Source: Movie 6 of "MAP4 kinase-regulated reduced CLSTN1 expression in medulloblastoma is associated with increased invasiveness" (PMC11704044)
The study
The authors examine the expression, location and function of Calsyntenin-1 (CLSTN1), a neuronal membrane protein that binds a kinesin light chain, in cultured cells of the childhood brain tumor medulloblastoma, and its relation to MAP4 kinases.

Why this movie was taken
To follow CLSTN1 inside living tumor cells. Human UW228 medulloblastoma cells stably overexpress CLSTN1 tagged with mNeonGreen. The only signal is this tagged protein, shown in grey (brighter means more tagged protein); there is no separate marker for nuclei, membranes or organelles. Single panel, Leica SP8 confocal, 63x objective, one image every 30 s for about 10 min; the printed clock runs from 0 to 630 s. Scale bar 20 µm. The methods mention 24 h with the MAP4 kinase inhibitor prostetin/12k or DMSO before imaging; the file does not say whether either applies here.

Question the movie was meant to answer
Where is the tagged CLSTN1 in the cells, and does its distribution change over minutes, and if so how?

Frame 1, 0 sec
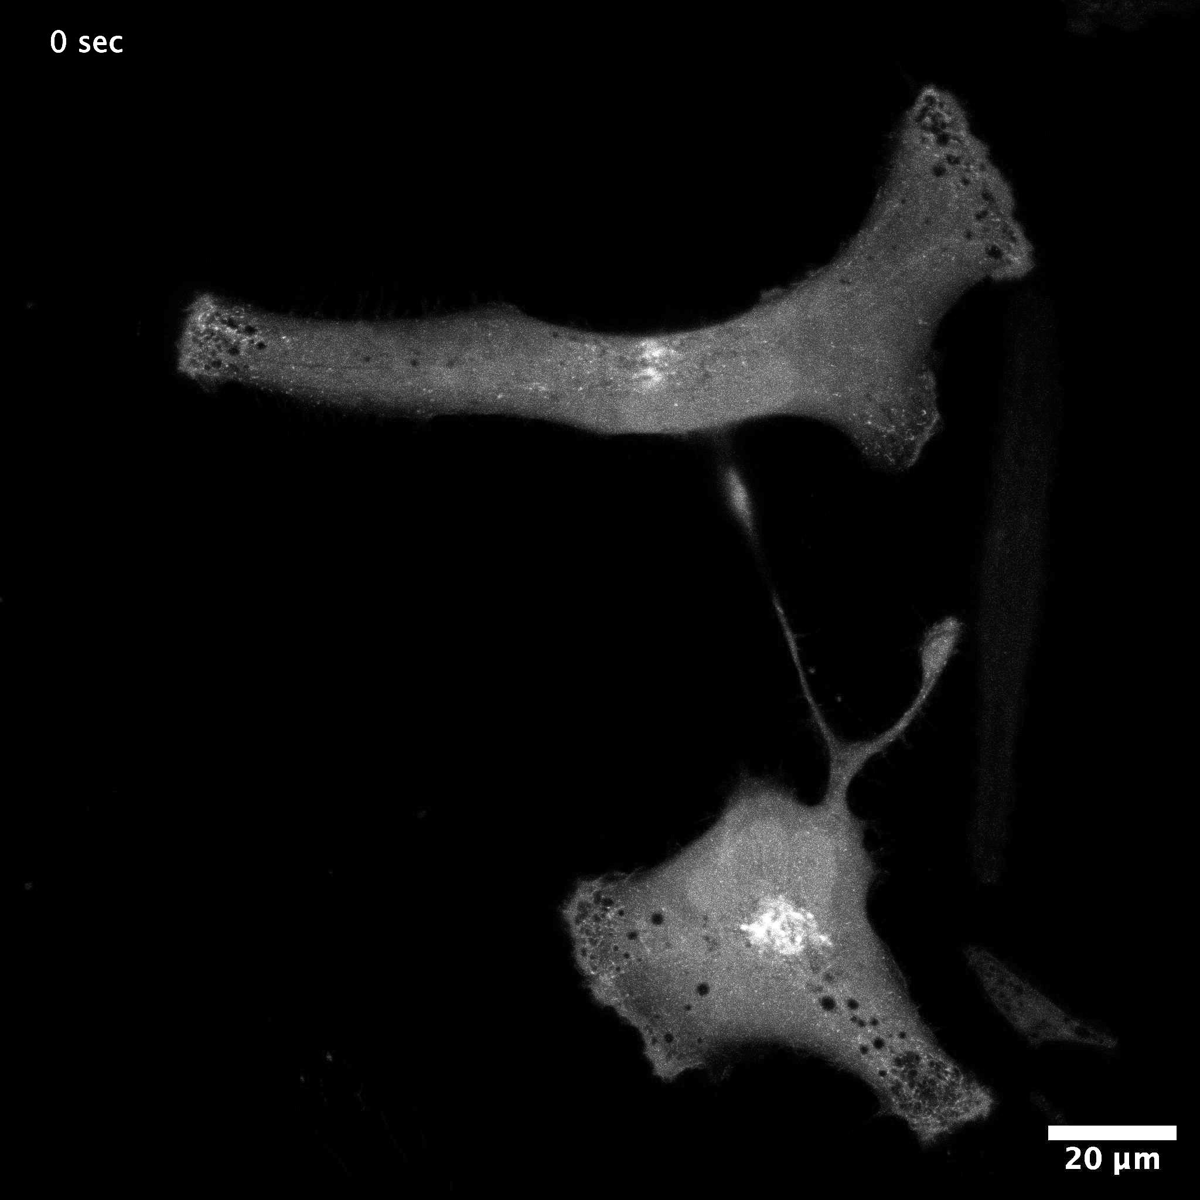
Calsyntenin-1 is a membrane-spanning cargo adaptor. In neurons it is made in the ER, passes through the Golgi and leaves in vesicles that kinesin-1 hauls along microtubules by gripping its cytoplasmic tail through kinesin light chain. The movie asks whether medulloblastoma cells, which crawl rather than grow axons, use a similar route, and where the tagged protein goes within minutes.

At time zero, both well-expressing cells concentrate CLSTN1-mNeonGreen in a compact cluster beside the nucleus, probably Golgi and trans-Golgi network, though no marker confirms it. Fine puncta, probably carriers or endosomes, are scattered beyond it; in the elongated cell some line up along the long axis, as microtubule-bound cargo would. A second pool sits at the broad cell ends, where puncta and a bright meshwork surround round, signal-free compartments, possibly macropinosomes or other vacuoles. The lower cell also extends a thin, forked process with swollen tips.

A diffuse haze fills the cytoplasm and is slightly stronger over the nucleus, which an intact membrane protein would not explain; cleaved tail fragment or freed fluorophore could. Neighbouring cells are much dimmer, so expression varies. One still cannot show whether puncta travel, or in which direction, and the treatment is unknown.

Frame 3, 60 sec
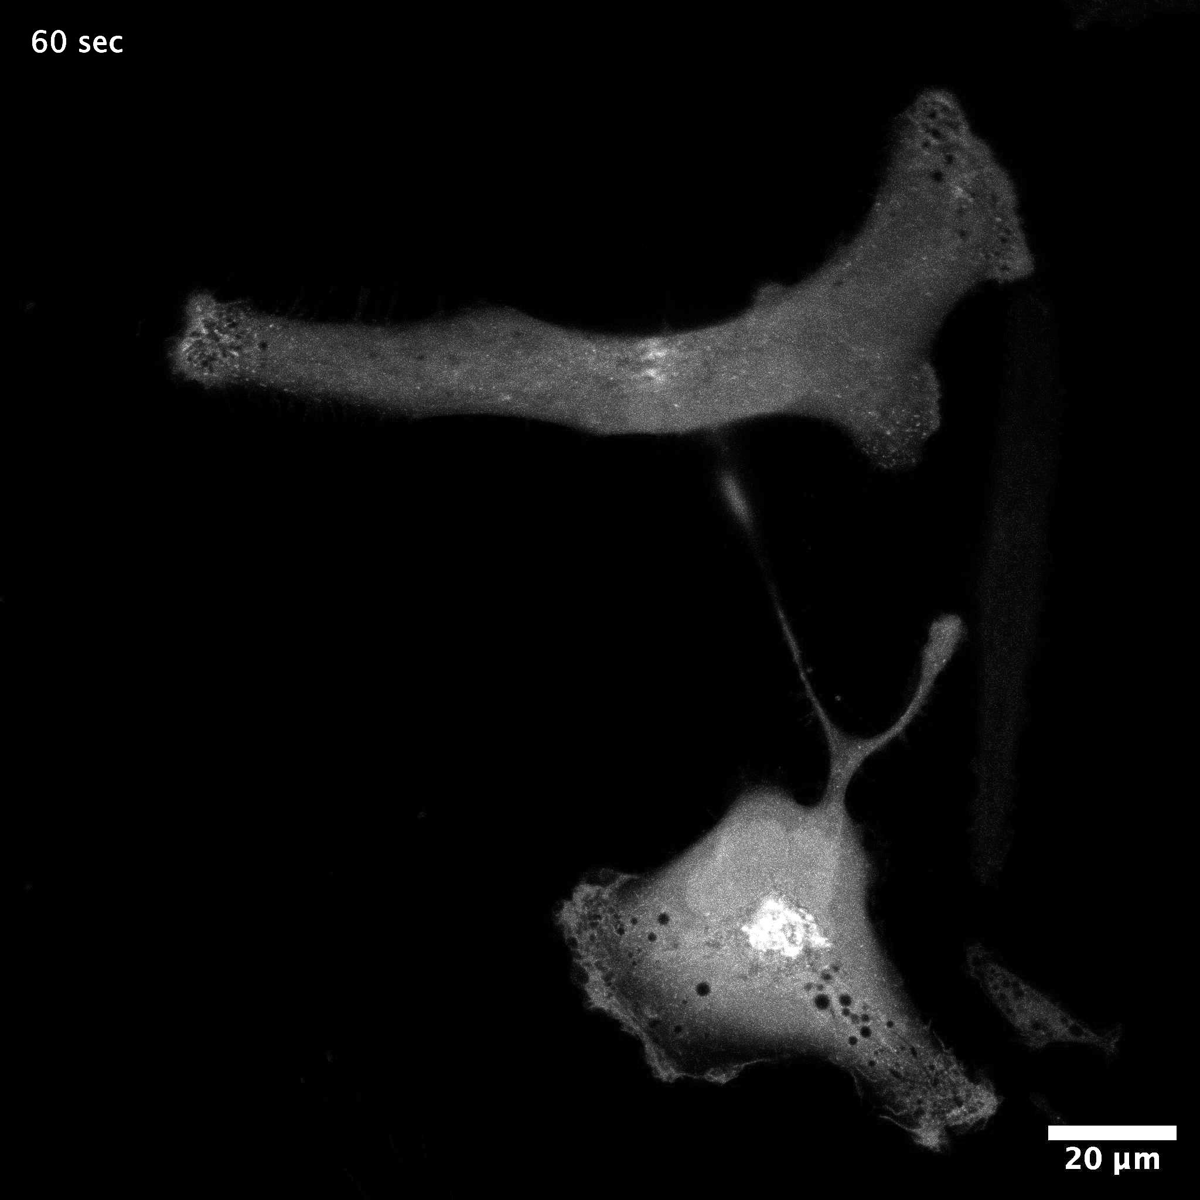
The lower cell is remodelling its edge quickly while its main CLSTN1 store stays put. A thin lamella advances between two corners of its lower margin: a small tuft at 30 s becomes a continuous, ruffled rim by 60 s, and the two vacuole-rich ends also push out folded edges, probably by Arp2/3-driven actin assembly. Tagged CLSTN1 outlines these rims, so some is probably on surface or nearby membrane, though stacked folds would also look bright.

Several signal-free vacuoles near these ends shift about 1–2 µm toward the nucleus, while another hardly moves. Inward movement beneath a ruffling margin strengthens the macropinosome reading, though no engulfment is seen.

The perinuclear cluster keeps its place and shape in both cells. The lower cell brightens while the upper cell dims and its puncta blur, so a focus shift is likelier than new protein. Kinesin at roughly 1 µm/s could carry a punctum 30 µm between images, so individual carriers cannot be followed reliably.

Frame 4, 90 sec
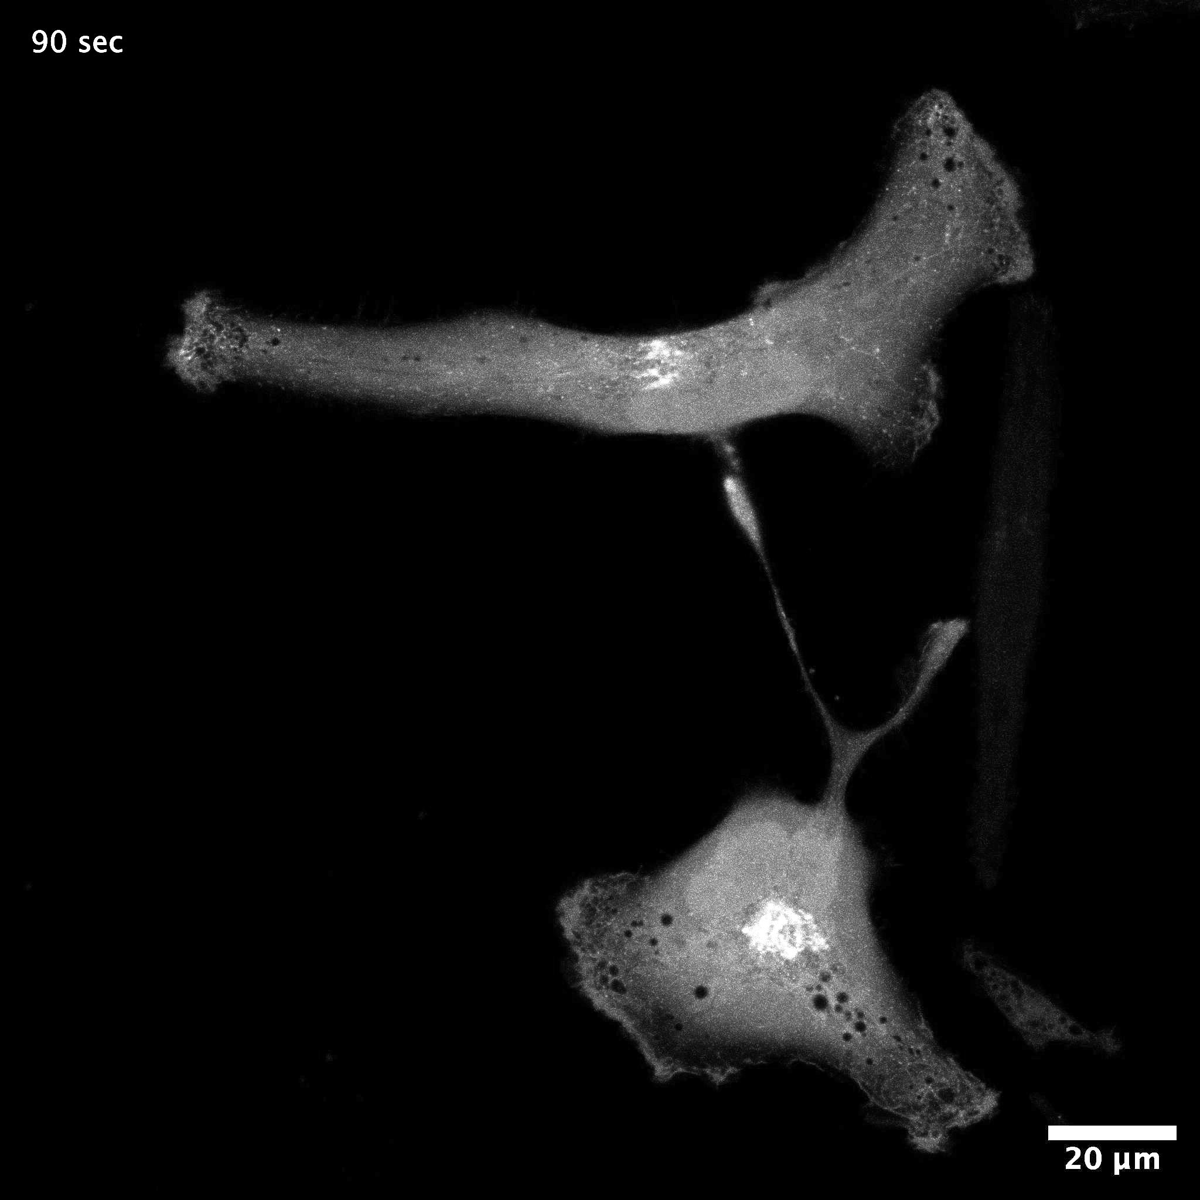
The upper cell's CLSTN1 store now looks like a Golgi: short, bright elements packed against a slightly brighter oval nucleus, with fine threads and rows of puncta running along the cell axis. Tubular carriers or endosomes on microtubules would look like this, though none is seen moving. The cluster, nucleus and process all sharpen together within 30 s, which supports a focus shift over a burst of export.

The ends keep ruffling. In the lower cell, a group of dark vacuoles appears just behind the left margin. At 60 s the same stretch carried thin-rimmed hollows at its very edge, possibly open cups, so macropinosomes closing from ruffles fit well, though closure itself falls between images. This cell's brightness barely changes over the interval, so a change of plane is a less likely cause here than in the upper cell. Older vacuoles near the right-hand end move roughly another 1 µm toward the nucleus, while the large one near the lower margin barely moves.

The forked process now shows a beaded segment reaching the upper cell's edge, but contact cannot be told from overlap. The lower cell's perinuclear store stays in place.

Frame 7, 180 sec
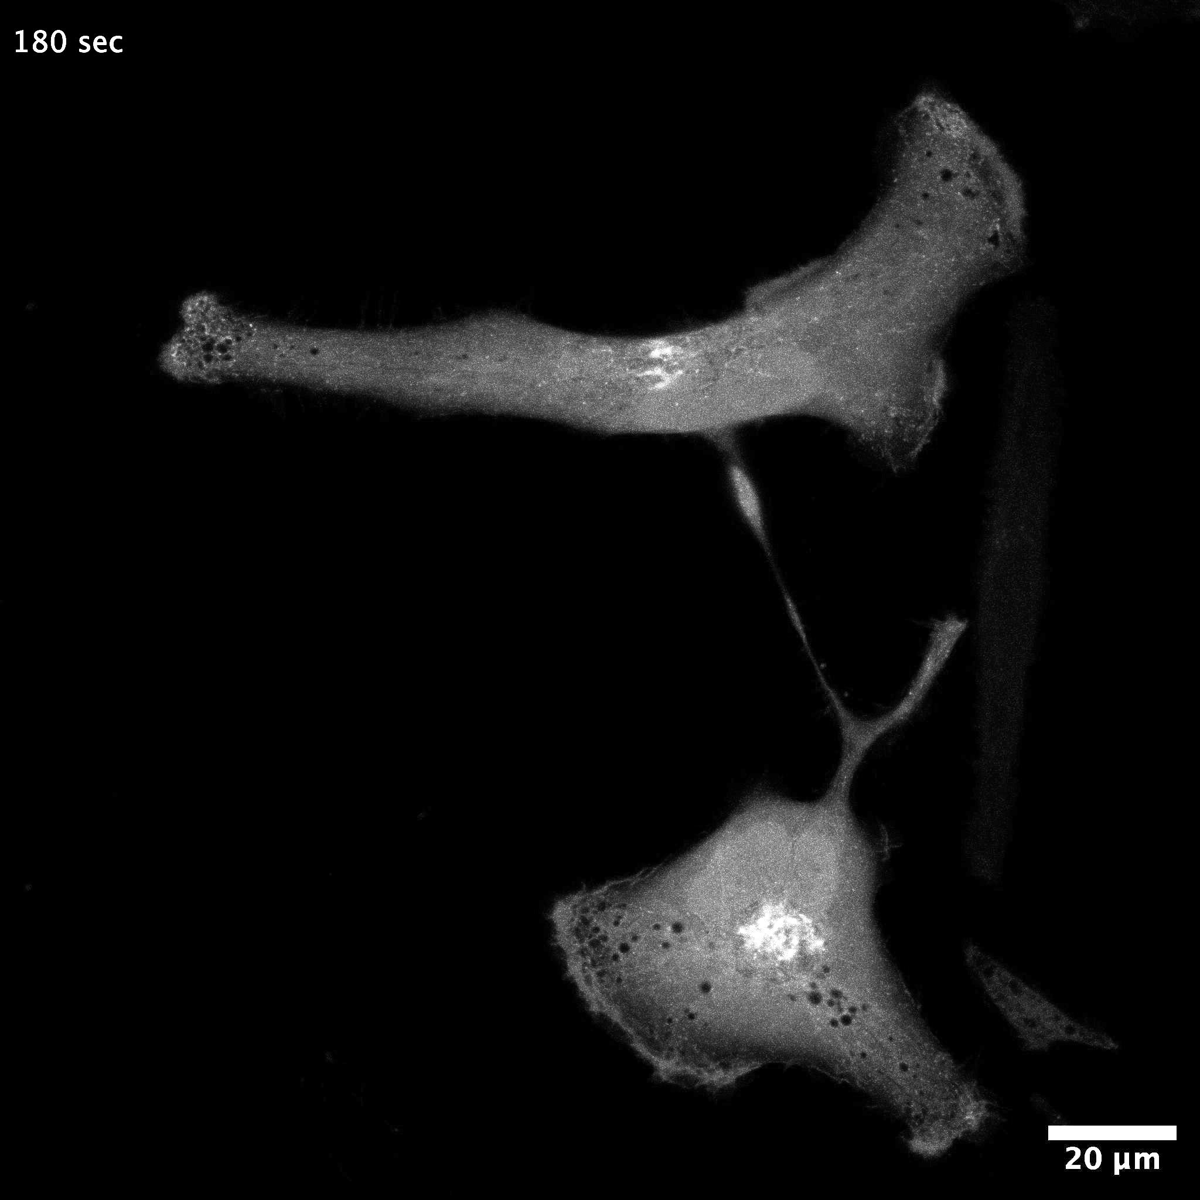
The peripheral membrane keeps turning over while CLSTN1's perinuclear stores stay anchored. Behind the lower cell's left margin, the few vacuoles seen at 90 s become a crowded band that persists from image to image. A brief focus shift is now less likely, and continued uptake through ruffles more so, though no closure is seen. One older vacuole there moves about 2 µm inward. The lower margin merges into a smoother, continuous lamella while the right-hand end narrows, probably because protrusive actin is competing between edges. The upper cell spreads a small tuft on its concave side into a thin flap that carries little CLSTN1.

The forked process shifts about 2 µm toward the upper cell, fork, swellings and adjacent specks together. This looks more like pulling or slackening than cargo moving along it; contact remains unproven.

Threads and puncta still surround the upper cell's Golgi-like elements, which change shape only slightly, so no large net export is evident.

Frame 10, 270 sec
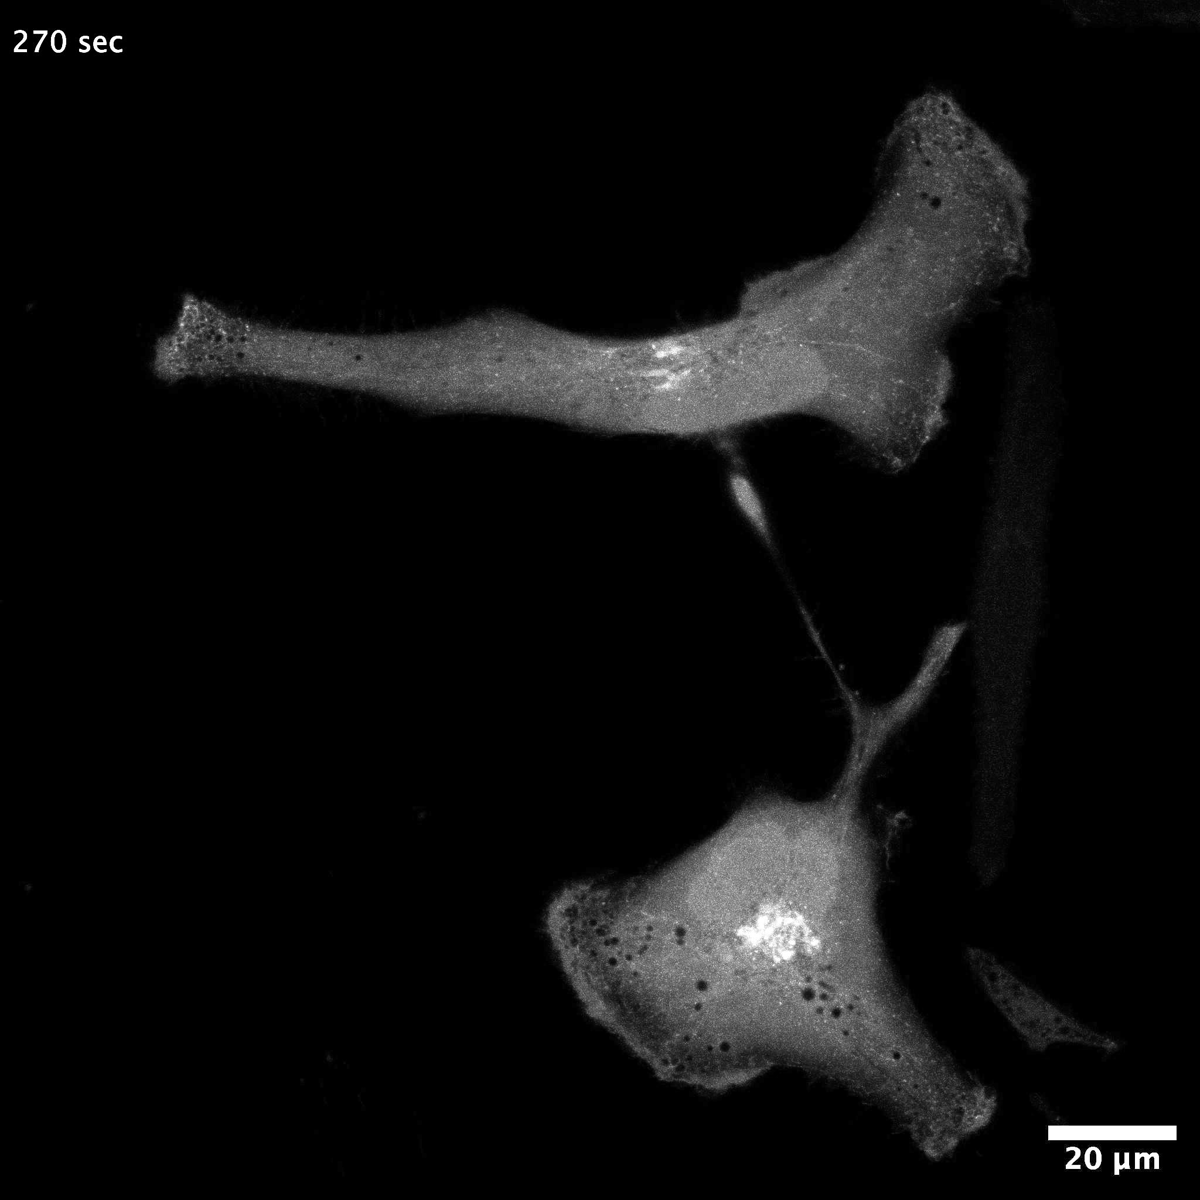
The cells keep moving vacuoles inward from the ruffling margins, now in both cells. The clearest case is in the upper cell's broad end, where one large vacuole steps toward the nucleus in every image, covering about 4–5 µm in 90 s. At roughly 0.05 µm/s this is far slower than long dynein-driven endosome runs in other cells (1–2 µm/s, PMC3167862), so actin flow or intermittent dynein pulls are likelier. In the lower cell, vacuoles behind the left margin spread into the cytoplasm and a large one appears behind the smooth lower lamella. The group nearer the right-hand end looks less crowded; fusion, shrinkage or a focus change could each explain that.

The process's fork shifts about 2 µm outward from its own cell and toward the dim neighbour, while the upper swelling stays put and the side branch straightens, suggesting tension through that branch.

The upper cell is lengthening. Its ruffling narrow end has advanced nearly 4 µm since the start and the stalk behind it has thinned from about 13 to 8 µm, while nucleus and CLSTN1 store together have drifted 2–3 µm the opposite way, toward the broad end. The store is therefore held to the nucleus rather than fixed in place. A long, fine thread now arches past this nucleus, possibly a tubular carrier or a surface fold; one image cannot decide.

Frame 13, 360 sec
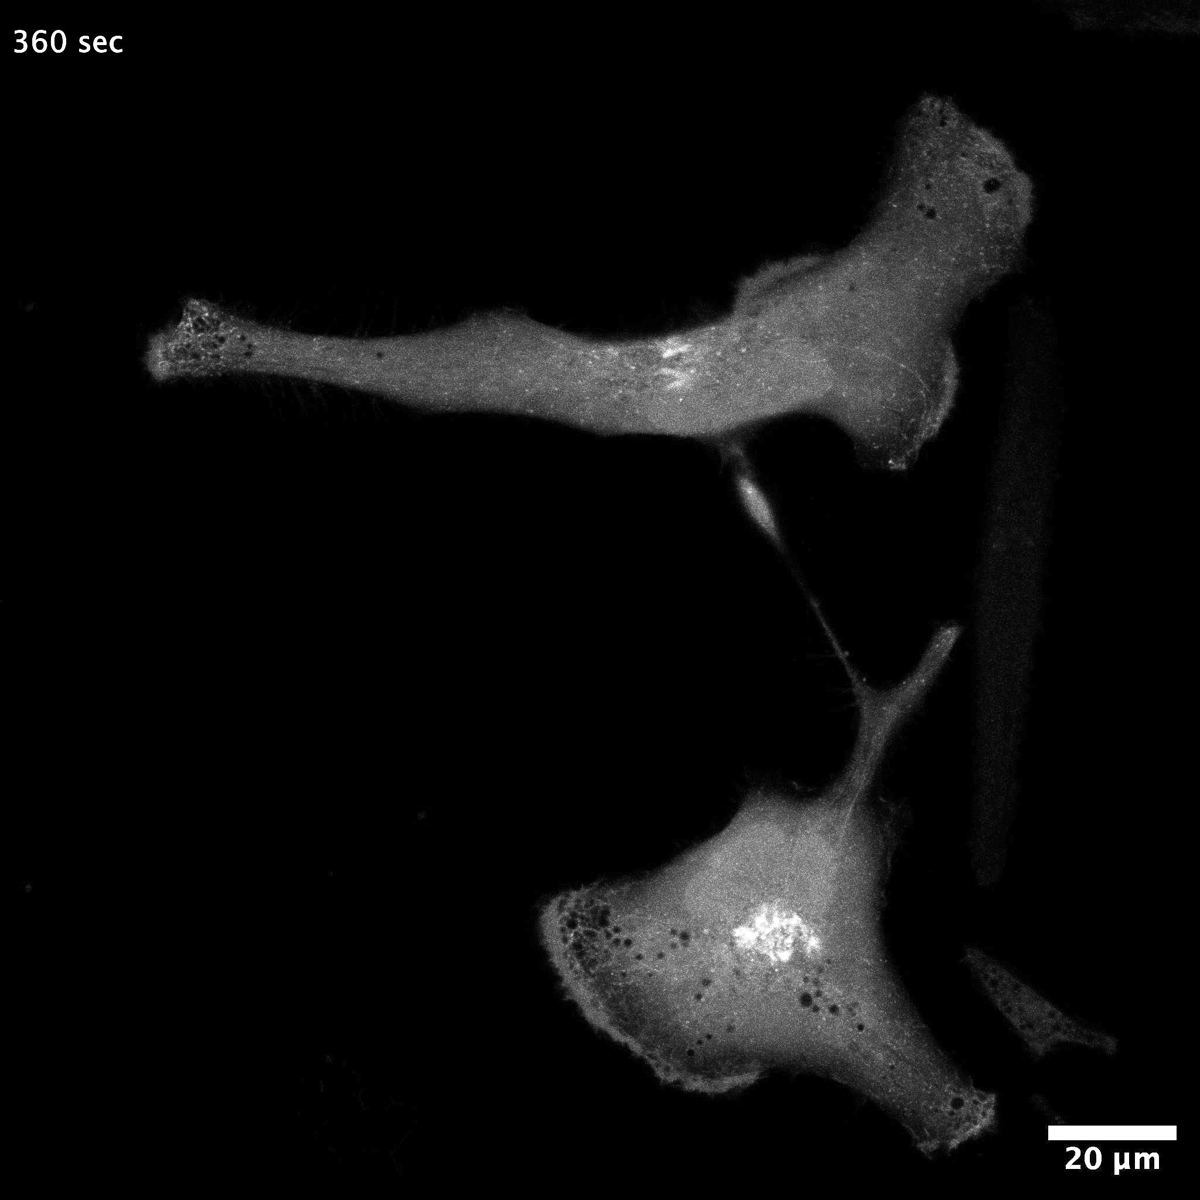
The upper cell gives the best hint so far of outward transport. The fine thread near the nucleus lasts through the interval and shifts about 10 µm into the lower lobe of the broad end, mostly between 300 and 330 s, finishing as a curve that points at the ruffling margin. A tubular carrier or endosome sliding along a microtubule fits better than a stationary fold, although a second thread replacing the first can't be ruled out. Its motor and origin remain unknown.

Membrane uptake probably continues. A large, irregular vacuole appears behind the broad end's margin by 330 s and rounds up, while another appears in the lower cell's right-hand end. Vacuoles behind its left margin look larger and more crowded, suggesting fusion. The upper cell's older vacuole slows to about 2 µm in 90 s.

The process's upper swelling moves a little over 1 µm, mostly sideways with the upper cell's nucleus and CLSTN1 store, which drift about 1 µm the same way; being towed by that cell explains this better than travel along the process. The swelling contains bright puncta, perhaps cargo paused there. The fork advances about 2 µm farther outward and its trunk thickens, while the side branch's tip begins to draw back. The lower cell's store hardly moves.

